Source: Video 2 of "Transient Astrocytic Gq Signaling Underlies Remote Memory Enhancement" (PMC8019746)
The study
The authors made transgenic mice whose astrocytes carry Optoα1AR-EYFP, a light-activated Gq-coupled receptor, to test what brief astrocytic Gq signalling does in the brain.

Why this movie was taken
To image astrocytes during strong blue LED illumination (1 mW, 1 s, through the objective; blue screen at 0–1 s). In vivo two-photon imaging, superficial somatosensory cortex, urethane-anaesthetised adult "patchy" mouse (only some astrocytes express the receptor), given 9-cis-retinal. Single panel: a static image of EYFP (green, receptor) and Rhod-2 (red, calcium dye) overlaid with a changing pseudocolour Rhod-2 F/F0 map (calcium; bar 100–300%). At the start, solid white circles mark EYFP-positive astrocytes; arrowheads with dotted circles mark EYFP-negative ones. Printed clock −30.0 to 90.0 s, about 0.5 s per frame. Scale bar 50 µm.

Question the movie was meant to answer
Does calcium change in EYFP-positive or EYFP-negative astrocytes around the light pulse, and if so when and where?

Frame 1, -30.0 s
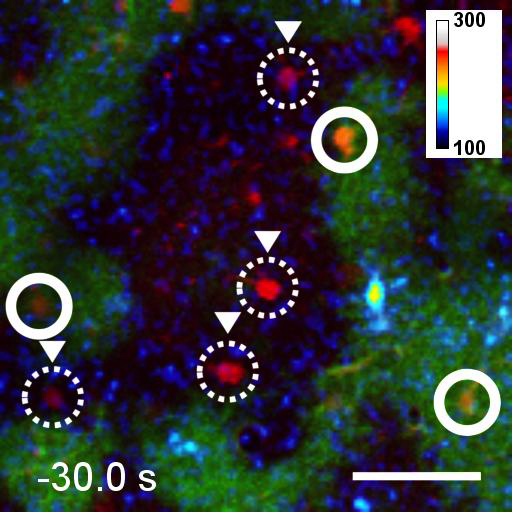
Cortical astrocytes divide the neuropil into bushy territories. In this patchy mouse, EYFP marks those whose membranes carry Optoα1AR, and its fine, diffuse signal fills broad areas around a large receptor-free region. Astrocytes in that region still take up Rhod-2, so receptor-bearing and receptor-free cells can be compared in the same tissue. Normally, noradrenaline acts on astrocytic α1 receptors, and Gq then drives phospholipase C, IP3 production and calcium release from the endoplasmic reticulum, largely through IP3R2. Here light will replace noradrenaline, with 9-cis-retinal supplied as the chromophore. The experiment asks whether a one-second pulse raises calcium only in receptor-bearing cells or also in their neighbours, which could be recruited through gap junctions or released ATP.

Thirty seconds before the pulse, the network is mostly quiet: the F/F0 map shows scattered, near-baseline speckle, much of it probably noise, in both kinds of territory. The bright circled somata belong to the static Rhod-2 image, so they show dye loading rather than high calcium. One exception is a compact spot at roughly 200% of baseline within EYFP-positive neuropil, with weaker signal around it. It is probably a spontaneous, local event in a process or small soma, though one frame cannot establish that.

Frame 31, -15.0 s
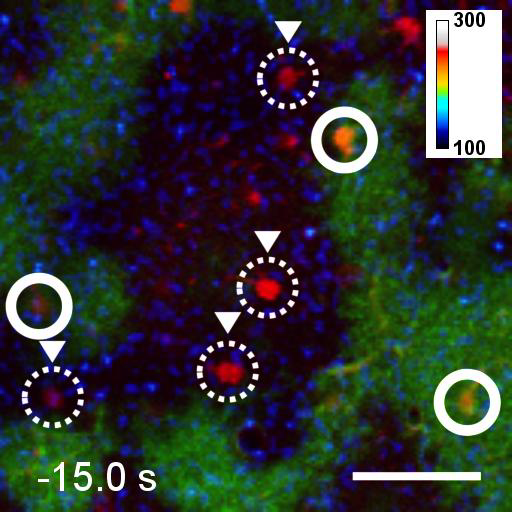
The astrocytes settle toward rest as the local calcium event ends without recruiting the wider network. In the receptor-bearing neuropil, the hot spot falls from about 200% of baseline to about 175% within 2 s while active signal appears roughly 10 µm further along, holds near that level until about -25 s, then breaks into fragments near 155–160% and is gone by -20 s. A fainter patch in the lower EYFP-positive territory fades by about -26 s. Lasting several seconds makes noise unlikely and supports a spontaneous event; the shift suggests travel along a process, though staggered local release would look similar. SERCA pumps refilling the endoplasmic reticulum and extrusion across the plasma membrane probably clear the calcium.

Two brief foci follow. One in receptor-bearing neuropil lasts about a second around -18 s; the other, at the receptor-poor rim of that territory, reaches about 175% between -20 and -18 s. With one event outside clear EYFP signal, nothing here shows that the receptor, perhaps weakly activated by the imaging laser, causes them. No circled soma of either type shows a sustained rise, leaving a quiet baseline for the pulse.

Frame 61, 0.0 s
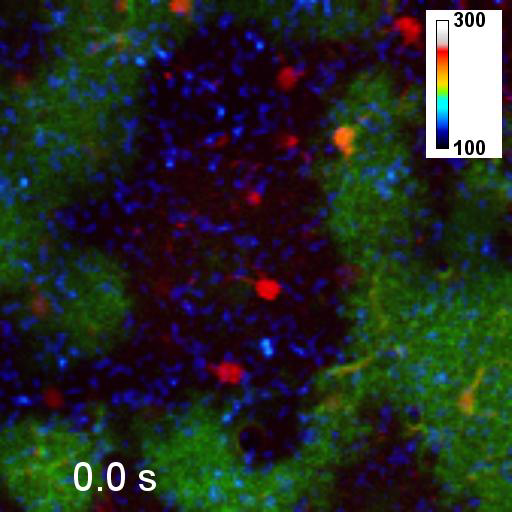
The astrocytes stay near rest right up to the pulse, with no spreading calcium rise in either receptor-bearing or receptor-free territory. One small local event does occur: a focus in the EYFP-positive neuropil below the upper-right soma rises to about 175% and lasts from about -12.5 to -10 s, then vanishes without spreading. It resembles the earlier spontaneous events, on a smaller scale. A weaker spot near a receptor-free soma flickers below 150% in the last second and is too faint to count as an event. Otherwise the F/F0 map shows only near-baseline flecks.

This quiet suggests that little IP3-driven release is under way. Other work shows that anaesthesia dampens astrocytic calcium signalling (PMC8172593), and urethane probably contributes here. Optoα1AR is probably mostly inactive too, its 9-cis-retinal awaiting isomerisation; the imaging laser has produced no cumulative calcium rise in EYFP-positive cells, which weakens the idea that it activates the receptor. The blue screen has not yet appeared, so this is still the pre-stimulus baseline.

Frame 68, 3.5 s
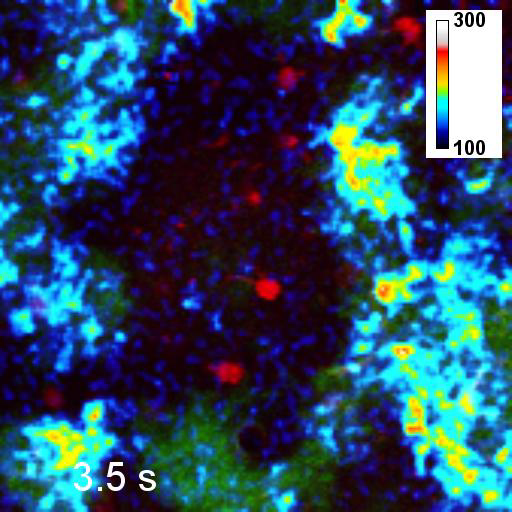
Receptor-bearing astrocytes respond to the pulse with calcium release that starts locally and soon engulfs much of their territories. At 2.0 s they show no clear rise, although F/F0 dips in both territory types. In a closely related setup from later work with these mice, a shutter blocks the detectors during the pulse (PMC10487464), so this dip is probably detector recovery and could hide a weak onset. By 2.5 s separate foci appear in several EYFP-positive territories, and by 3.5 s the active parts reach about 160–200% of baseline.

The roughly second-long lag after light-off suits IP3 building up through Gq and phospholipase C, then calcium-induced release amplifying it. Scattered starts favour activation in each cell over one travelling wave. Near the bright upper-right EYFP-positive soma, foci in the processes appear at 2.5 s while the soma is barely raised, but the soma follows within one frame, at about 170% by 3.0 s. A high surface-to-volume ratio could concentrate IP3 in fine processes, though a half-second lead is at the limit of this frame rate.

Receptor-free somata and their neuropil stay near baseline, arguing against a direct light or heating effect and showing no recruitment yet. One EYFP-positive territory beside the lower vessel remains mostly quiet, so responsiveness varies.

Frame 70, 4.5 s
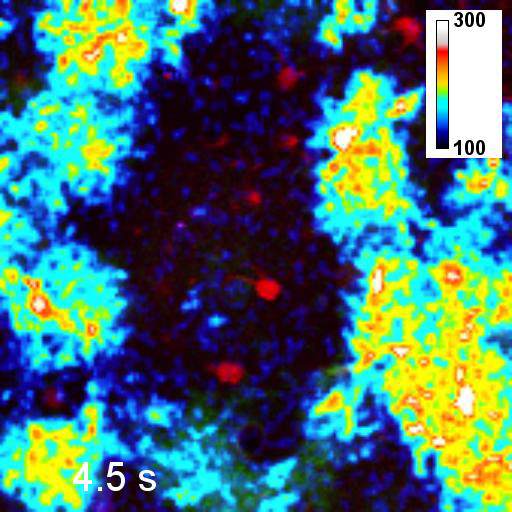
Calcium release becomes cell-wide in the receptor-bearing astrocytes as the separate foci merge and fill each territory. Within a second most EYFP-positive neuropil rises to about 170–200% of baseline, with spots near the 300% ceiling, probably because IP3 keeps accumulating after light-off and released calcium sensitises neighbouring IP3 receptors.

Somata now join and quickly overtake. In the left-hand territory, foci in the processes reach about 165% at 3.5 s while the cell body is only faintly raised, near 135%; the soma is at about 200% by 4.0 s and 275% by 4.5 s, with an attached main process almost as hot. The lower-right soma overtakes its neuropil even sooner, by 3.5 s. Processes therefore lead by about half a second at most, after which the cell body is the strongest part.

The quiet EYFP-positive territory beside the lower vessel begins a patchy rise, so it was late rather than unresponsive. Weaker receptor expression or light could explain the delay, but so could a signal from active neighbours.

Receptor-free somata stay dark in the F/F0 map, and the response stops sharply at the territory borders. Two small, weak patches near the central one are too limited to indicate recruitment.

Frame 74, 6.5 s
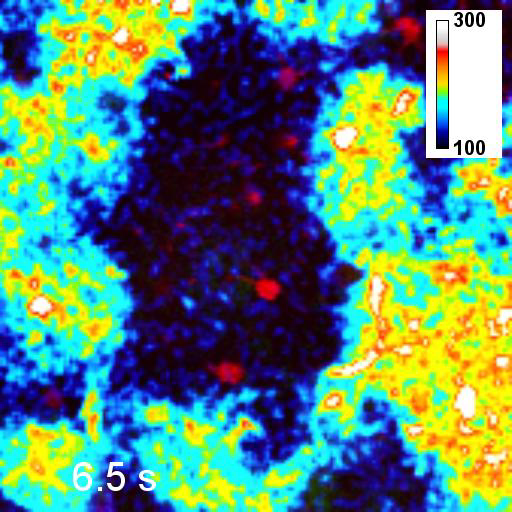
The receptor-bearing astrocytes keep recruiting their own slower parts while the earliest responders begin to plateau, as expected if IP3 outlasts the pulse by several seconds. The late territory beside the lower vessel fills over about a second. Its scattered foci merge, and the strip against the vessel rises from weak at 5.0 s to above 200% by 6.0 s, probably an endfoot lagging behind its neuropil. In the large right-hand territory, calcium extends along a thick process toward the receptor-free border, joining separate bright segments into a nearly continuous line by 6.5 s. This looks like release propagating within one cell, although staggered local release could appear the same.

In the upper-right territory, fine processes have stopped rising and ease slightly from about 200%, while the soma stays at the 300% ceiling, where further increases would be hidden.

Receptor-free somata show no clear rise, although their neighbours have been active for several seconds. The two weak patches near the central one shrink to flicker, so recruitment remains unsupported.

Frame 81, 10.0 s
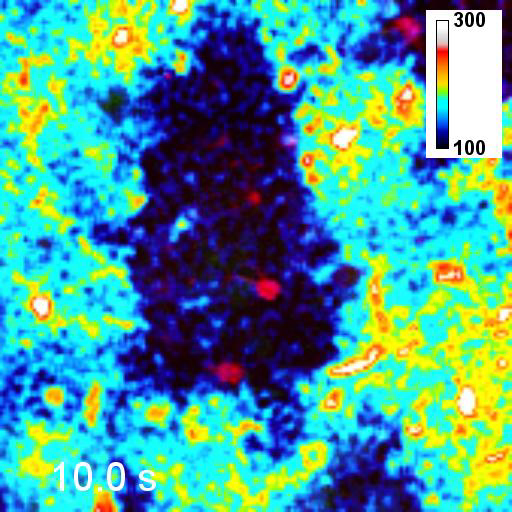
Calcium signalling now spreads beyond the receptor-bearing astrocytes, so the earlier view that recruitment was unsupported no longer holds. A receptor-free soma beside the upper-right EYFP-positive territory rises weakly by 7.5–8.0 s, reaches about 200% at 9.0 s and about 265% at 10.0 s. Another, at the lower left, follows to about 215% by 10.0 s as the quiet neuropil around it fills. A third, on the right border, is just starting.

Cells at the border respond first and the quiet region shrinks from its edges, while the more central somata stay at baseline. This delayed, inward order suggests a signal from active neighbours, either IP3 through gap junctions or released ATP acting on purinergic receptors; the frames cannot separate them. A small patch strengthening deep inside from 9.0 s could reflect a diffusible messenger or a spontaneous event.

Meanwhile, the directly activated neuropil has passed its plateau but only just, easing to about 175–195%, probably as clearance begins to overtake release, while several somata and a thick process stay high.

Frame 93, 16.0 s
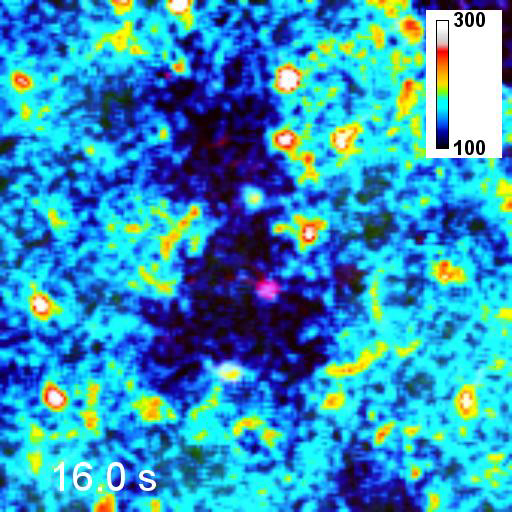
Calcium recruitment moves deeper into the receptor-free astrocytes, largely cell by cell from the border inward. The somata beside the upper-right territory and at the lower left reach about 290%. Another right-border astrocyte starts as a small spot near 12 s and by 16 s has a hot core with active processes.

The deep patch now looks like recruitment rather than a chance event: it intensifies at 12 s, joins activity spreading from the left border by 13 s and fills a rounded domain by 15 s, probably one astrocyte's territory. Such domain-wide filling suggests that each cell amplifies the incoming signal with its own store release, although gap-junctional IP3 and extracellular ATP both remain possible.

The lower receptor-free soma climbs gradually from about 125% at 12 s to 180% at 16 s. The small upper-central soma lags near 135% until 15 s and then catches up within a second, while the most central one reaches only about 140%; its pink tint includes static dye signal. Meanwhile, receptor-bearing neuropil and the thick process keep declining, to about 155% and 200%, as clearance probably outpaces release, while several somata stay high.

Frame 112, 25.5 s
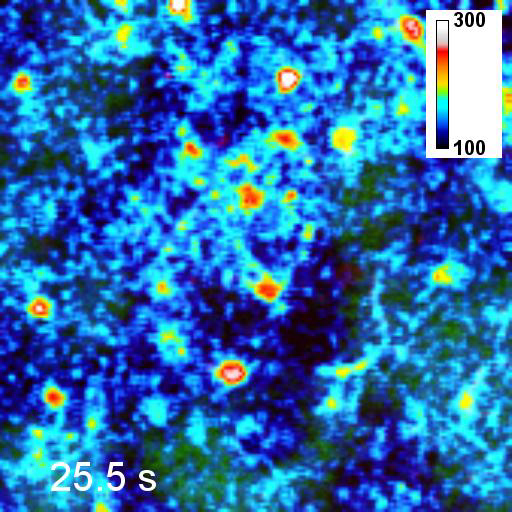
Recruitment now reaches the deepest receptor-free astrocytes while the directly activated cells recover, so the response survives as a slow inward wave. The upper-central soma is already near 200% at 17.5 s, when its surroundings are still mostly quiet. Its neuropil fills by 19–21 s, linking the active left and right domains, and the soma peaks near 260% at 22.5 s. The most central soma brightens gradually from about 165% at 17.5 s to about 240%, and the lower one reaches about 265%, yet much of the neuropil between them stays near baseline.

Soma-led recruitment in these cells reverses the brief process-first order seen under light, although stronger somatic dye signal may make early rises easier to detect. Calcium released around the soma may later spread into processes.

The right-border astrocyte and the left domain weaken within about 10 s. Cells firing in turn, strongly even far from the source, fit each cell releasing its own stores once a threshold is passed. That does not show that each cell relays the signal onward: in cultured astrocytes, ATP flowing outward without regeneration reaches distant cells without declining with distance (PMC5640625). Receptor-bearing neuropil falls toward baseline, probably as Gq signalling ends and SERCA refills the stores.

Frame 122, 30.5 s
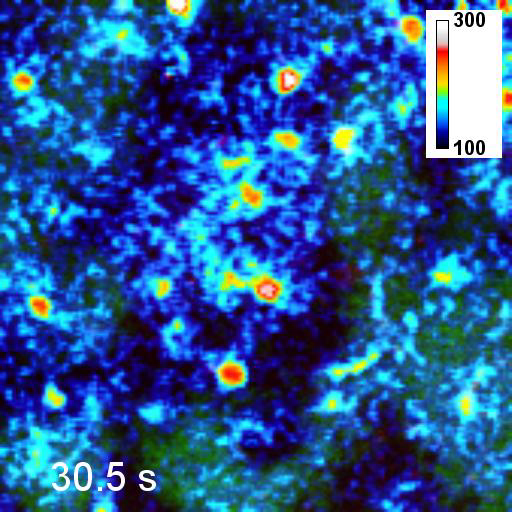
The calcium wave is running out: the astrocyte at the centre of the receptor-free region reaches its plateau while most cells recruited before it recover. Its soma climbs from about 240% to about 260% by 27 s and then holds there. Signal builds in a short arm beside the soma from about 26.5 s, and by 30.5 s it joins a neighbouring spot to the cell body near 200%. This fits the soma-first order noted earlier, with released calcium probably recruiting stores in a main process, although a separate local source is possible.

Activity in the neuropil above this cell shifts toward it, the upper part dimming as the part beside the soma stays near 150–170%. Below and to the right, tissue remains near baseline despite bordering active cells, so proximity alone does not ensure recruitment.

The lower receptor-free soma slips from about 265% to 245%, and the lower-left one falls from about 240% to below 200%. Several somata elsewhere outlast their neuropil, perhaps because their smaller surface-to-volume ratio slows clearance. In the right-hand receptor-bearing territory, the thick process still holds near 200% in places, so recovery is uneven even within a cell.

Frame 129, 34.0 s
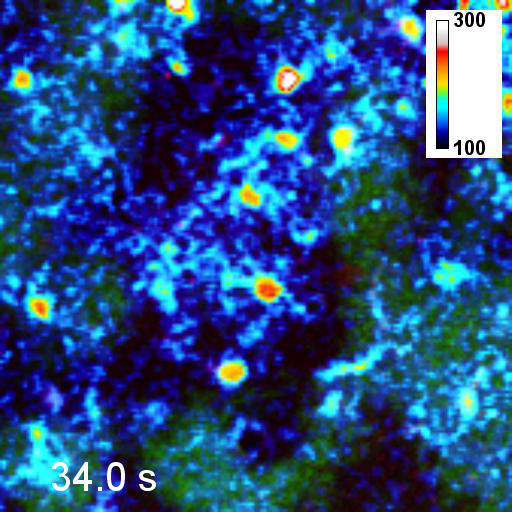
The last deep receptor-free astrocyte has now passed its peak, so the inward calcium wave has essentially stopped rather than travelling on. Its soma holds near 260% until about 33 s, then drops to about 235% by 34.0 s, while the short arm beside it falls from about 200% to about 175%. The neuropil above also thins toward baseline. The lower receptor-free soma declines further, to about 210%, and the thick process in the right-hand receptor-bearing territory weakens.

Somata again outlast most fine processes, consistent with slower clearance from a larger volume. Falling IP3 and IP3-receptor inactivation probably let SERCA and plasma-membrane extrusion win. The dark tissue below and to the right is still not recruited, perhaps because the intercellular signal has fallen below threshold.

One small site at the edge of the upper-left receptor-bearing territory flares again. It had reached 200–240% with the main response, dimmed to about 140% by 30–32 s, and returns to nearly 200% from 33 s. It stays local, and could be a second release in a process that had already responded.

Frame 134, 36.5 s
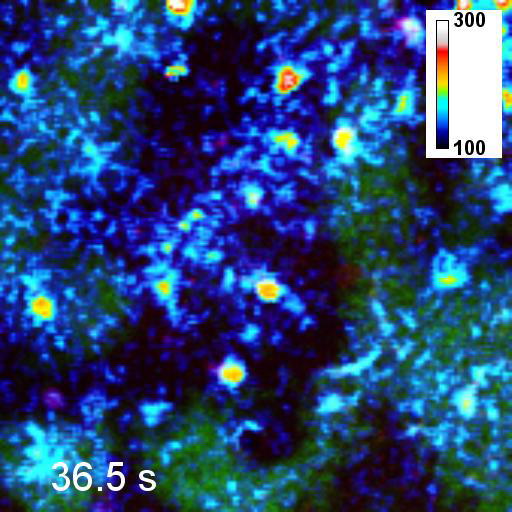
The astrocytes keep clearing calcium, and the last deep receptor-free cells are now recovering together. The central soma falls from about 235% to near 205% as its short arm breaks into weak fragments, and the upper-central soma drops from about 210% to roughly 175%; its pale look is static dye showing through, not a return to 300%. The thick process in the right-hand receptor-bearing territory eases to about 165%. SERCA uptake and membrane extrusion probably now exceed a dwindling IP3-driven release.

One spot clears more slowly than the tissue around it. In the receptor-free neuropil left of the central soma, a compact focus has been active near 190–205% since that domain was recruited at about 16 s; it dips briefly around 34 s and stands out near 190% as its surroundings thin. This is probably a small soma or thick process retaining calcium rather than a new late release.

The focus beside the upper-left receptor-bearing territory persists near 190–200% without spreading, so neither restarts the wave.

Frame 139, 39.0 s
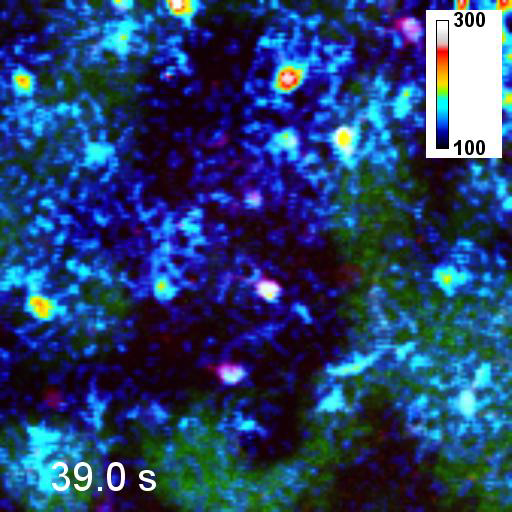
The receptor-free astrocytes at the core of the quiet region are approaching the end of their recovery, with their somata now following their processes down. The central and lower somata are still slightly above 200% at 36.5 s but fall to roughly 150–170% by 39.0 s; their pale pink-white look is static dye showing through as calcium drops. The upper-central soma is near 140%, and the neuropil between these cells is thin and broken. SERCA uptake and membrane extrusion are probably emptying the larger somatic volume after the IP3 signal has waned.

The two local foci also fail to restart the wave. The one beside the upper-left receptor-bearing territory fades by 39.0 s, about 5 s after it flared again, and the long-lasting one left of the central soma slips to about 180%.

Recovery stays uneven: the left-hand receptor-bearing soma remains near 205%, and the receptor-free soma beside the upper-right territory stays near 265%. The thick process keeps about 160–180% along much of its length.

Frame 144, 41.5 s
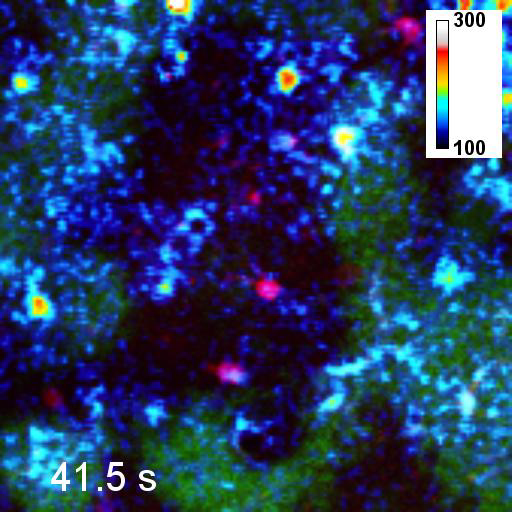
The receptor-free astrocytes at the core come close to completing their calcium recovery, ending the wave they received from their neighbours. The central soma falls from about 170% to near 135% by 40.5 s and 130% by 41.5 s; the lower soma and the small soma beside the upper-right receptor-bearing territory reach about the same level, and the upper-central one is at about 110–115%. The remaining tint in their somata is therefore a small calcium excess over the static dye signal. In this final fall, store release has probably largely stopped, and SERCA uptake and membrane extrusion act almost unopposed.

Elsewhere clearance lags. The soma farther up that border eases from about 265% to about 235%, the left-hand receptor-bearing soma fluctuates around 200–210%, and the thick process holds near 170%. Left of the centre, patchy neuropil and its lasting focus remain active, though dimmer, at about 165%.

At the edge of the upper-left receptor-bearing territory, a small focus appears at 41.0 s and persists at 41.5 s, near where one ended earlier. It may be repeated local release, but it has not spread.

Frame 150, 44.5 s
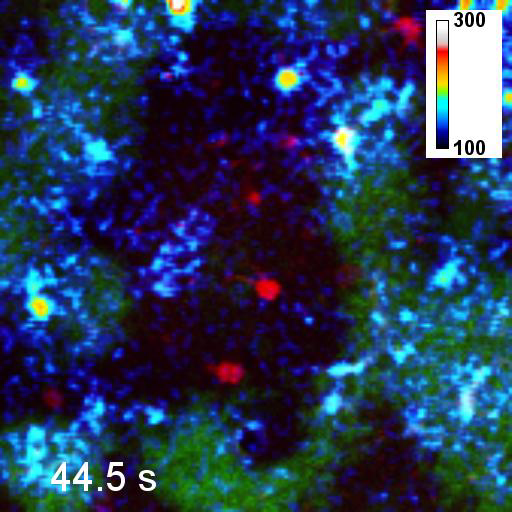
The recruited receptor-free cells at the core are now back at rest, while several cells elsewhere keep a modest calcium elevation. The central and lower receptor-free somata lose their last raised calcium by 44.5 s, leaving only static dye signal, and the small one beside the upper-right territory keeps only a trace. The division does not follow receptor expression: the upper soma, marked receptor-free, is still near 200%. Right-hand receptor-bearing neuropil holds patches near 150%, so some IP3 production or calcium entry probably lingers there, but the territory beside the lower vessel is mostly quiet.

In the upper-left receptor-bearing territory, a compact patch persists near 160% and stands out as the signal around it thins. It is probably a thicker branch or small soma clearing more slowly than fine processes. The left-hand receptor-bearing soma stays near 200%. Part of the thick process dims at 44.5 s after several steady seconds near 165%.

The neuropil left of centre, including its long-lasting focus, fades from about 165% to 145–155% without spreading, and the focus at the upper-left border also weakens.

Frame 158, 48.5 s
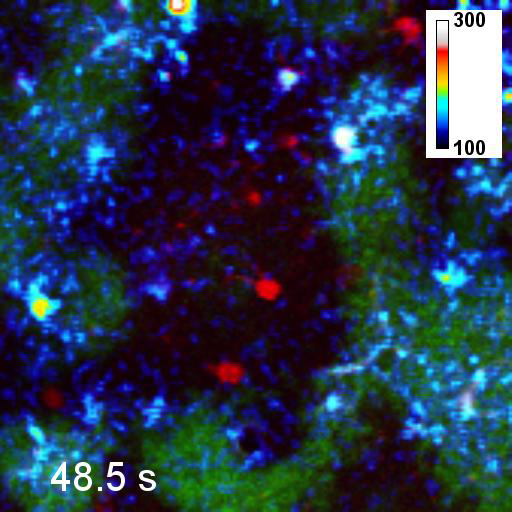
The calcium response keeps draining, and its slowest compartments, several cell bodies, are now following. The upper receptor-free soma falls from about 200% at 44.5 s to roughly 165% by 48 s. A smaller soma at the far left drops from about 195% to 135%. In the bright upper-right receptor-bearing soma, the hot core shrinks and vanishes; its white appearance now is static dye over a signal nearer 175%, so calcium is falling there too. SERCA uptake and membrane extrusion probably drive these declines.

Left of centre, the receptor-free neuropil breaks up and fades to a weak remnant, while the core somata stay at rest. The left-hand receptor-bearing soma barely changes from about 200%, so either its release or its slow clearance persists.

The middle of the right-hand thick process is still traceable near 150%, but its end toward the receptor-free region has dropped to about 120–130%, so it is clearing unevenly along its length. At the edge of the upper-left receptor-bearing territory, small foci reappear at up to about 170–180% without spreading, which may be repeated local release.

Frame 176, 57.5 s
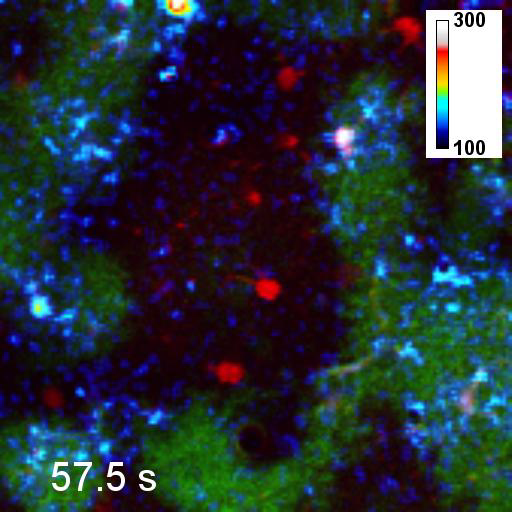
The astrocytes' remaining calcium load is draining cell body by cell body. The upper receptor-free soma falls from about 165% to near baseline by 54.5–56 s, leaving only static dye signal, so the last marked recruited cell is now at rest about 10 s after the core ones. The far-left soma also reaches rest.

The left-hand receptor-bearing soma finally gives way. It holds near 200% until about 51.5 s, then slips unevenly to about 175% as its attached process shortens. This probably reflects waning IP3-driven release while SERCA uptake and membrane extrusion continue. The right-hand thick process is down to a trace near 115%, the lower-right soma falls to about 130%, and the bright upper-right soma is slower, still near 165%. The neuropil left of centre is down to flecks.

A soma at the upper edge is the exception, only now starting to fluctuate below the ceiling. Patches near 150% persist in the upper-left receptor-bearing neuropil, probably from lingering local release. At that territory's border, the signal since about 54 s sits on either side of a small dye-filled spot rather than at the earlier focus, so slight displacement of that spot could be producing it.

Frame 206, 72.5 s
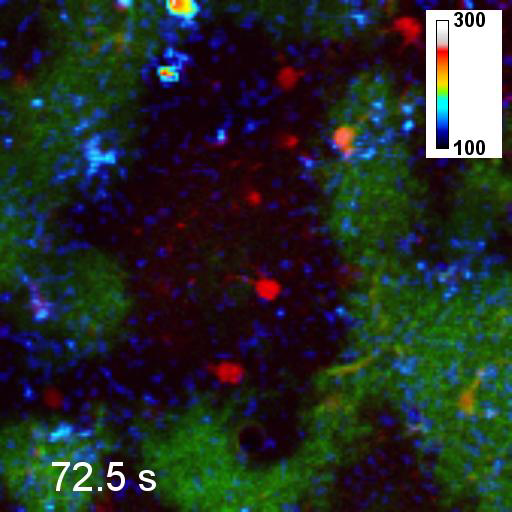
The receptor-bearing astrocytes are completing most of their recovery, more than a minute after a one-second pulse, with cell bodies and thick branches emptying last. The left-hand soma is near 155–160% from 62.5 to 70.0 s, then drops to about 130% at 72.5 s, although one frame may exaggerate that last step. The thick process reaches its static dye level by about 62.5 s and the lower-right soma by about 70 s, while the upper-right soma falls from about 165% to 115%, leaving only a trace. Right-hand neuropil thins too. IP3-driven release has probably largely ended, letting SERCA uptake and membrane extrusion restore rest.

Activity persists at a few sites. The upper-edge soma eases to about 230%, and a patch in the upper-left territory holds near 150%, probably lingering local release or slow clearance. The signal on that territory's border repeatedly exceeds 200%, but it keeps flanking a small dye-filled spot, so displacement of that spot is at least as likely as calcium. The receptor-free core stays quiet, so no second wave follows.

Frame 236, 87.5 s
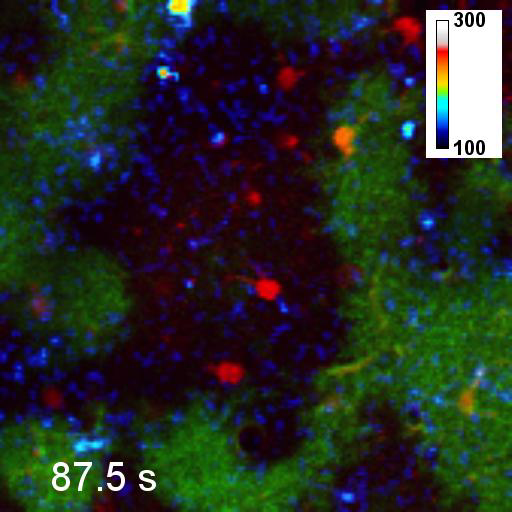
The directly activated astrocytes finish emptying their slowest compartments, and the network approaches its pre-pulse state with no sign of a second wave. The left-hand receptor-bearing soma keeps a faint calcium signal, about 120%, until about 80 s and is down to static dye by 82.5 s. The upper-right soma does the same. SERCA uptake and membrane extrusion probably complete this tail once IP3 has fallen. Right-hand receptor-bearing neuropil thins to scattered flecks, and the core receptor-free somata stay at rest.

Recovery is still incomplete at a few sites. The upper-edge soma slips only to about 200%, and the upper-left neuropil patch shrinks from about 150% to a weak remnant near 130%. The signal on that territory's border stays above 200%, but it is now strongest a micron or two to one side of a small dye-filled spot. A weaker signal beside a dye-filled streak in the upper receptor-free tissue is offset from its dye in roughly the same direction. This shared offset makes slight tissue displacement the likelier cause, although persistent local calcium entry cannot be excluded.

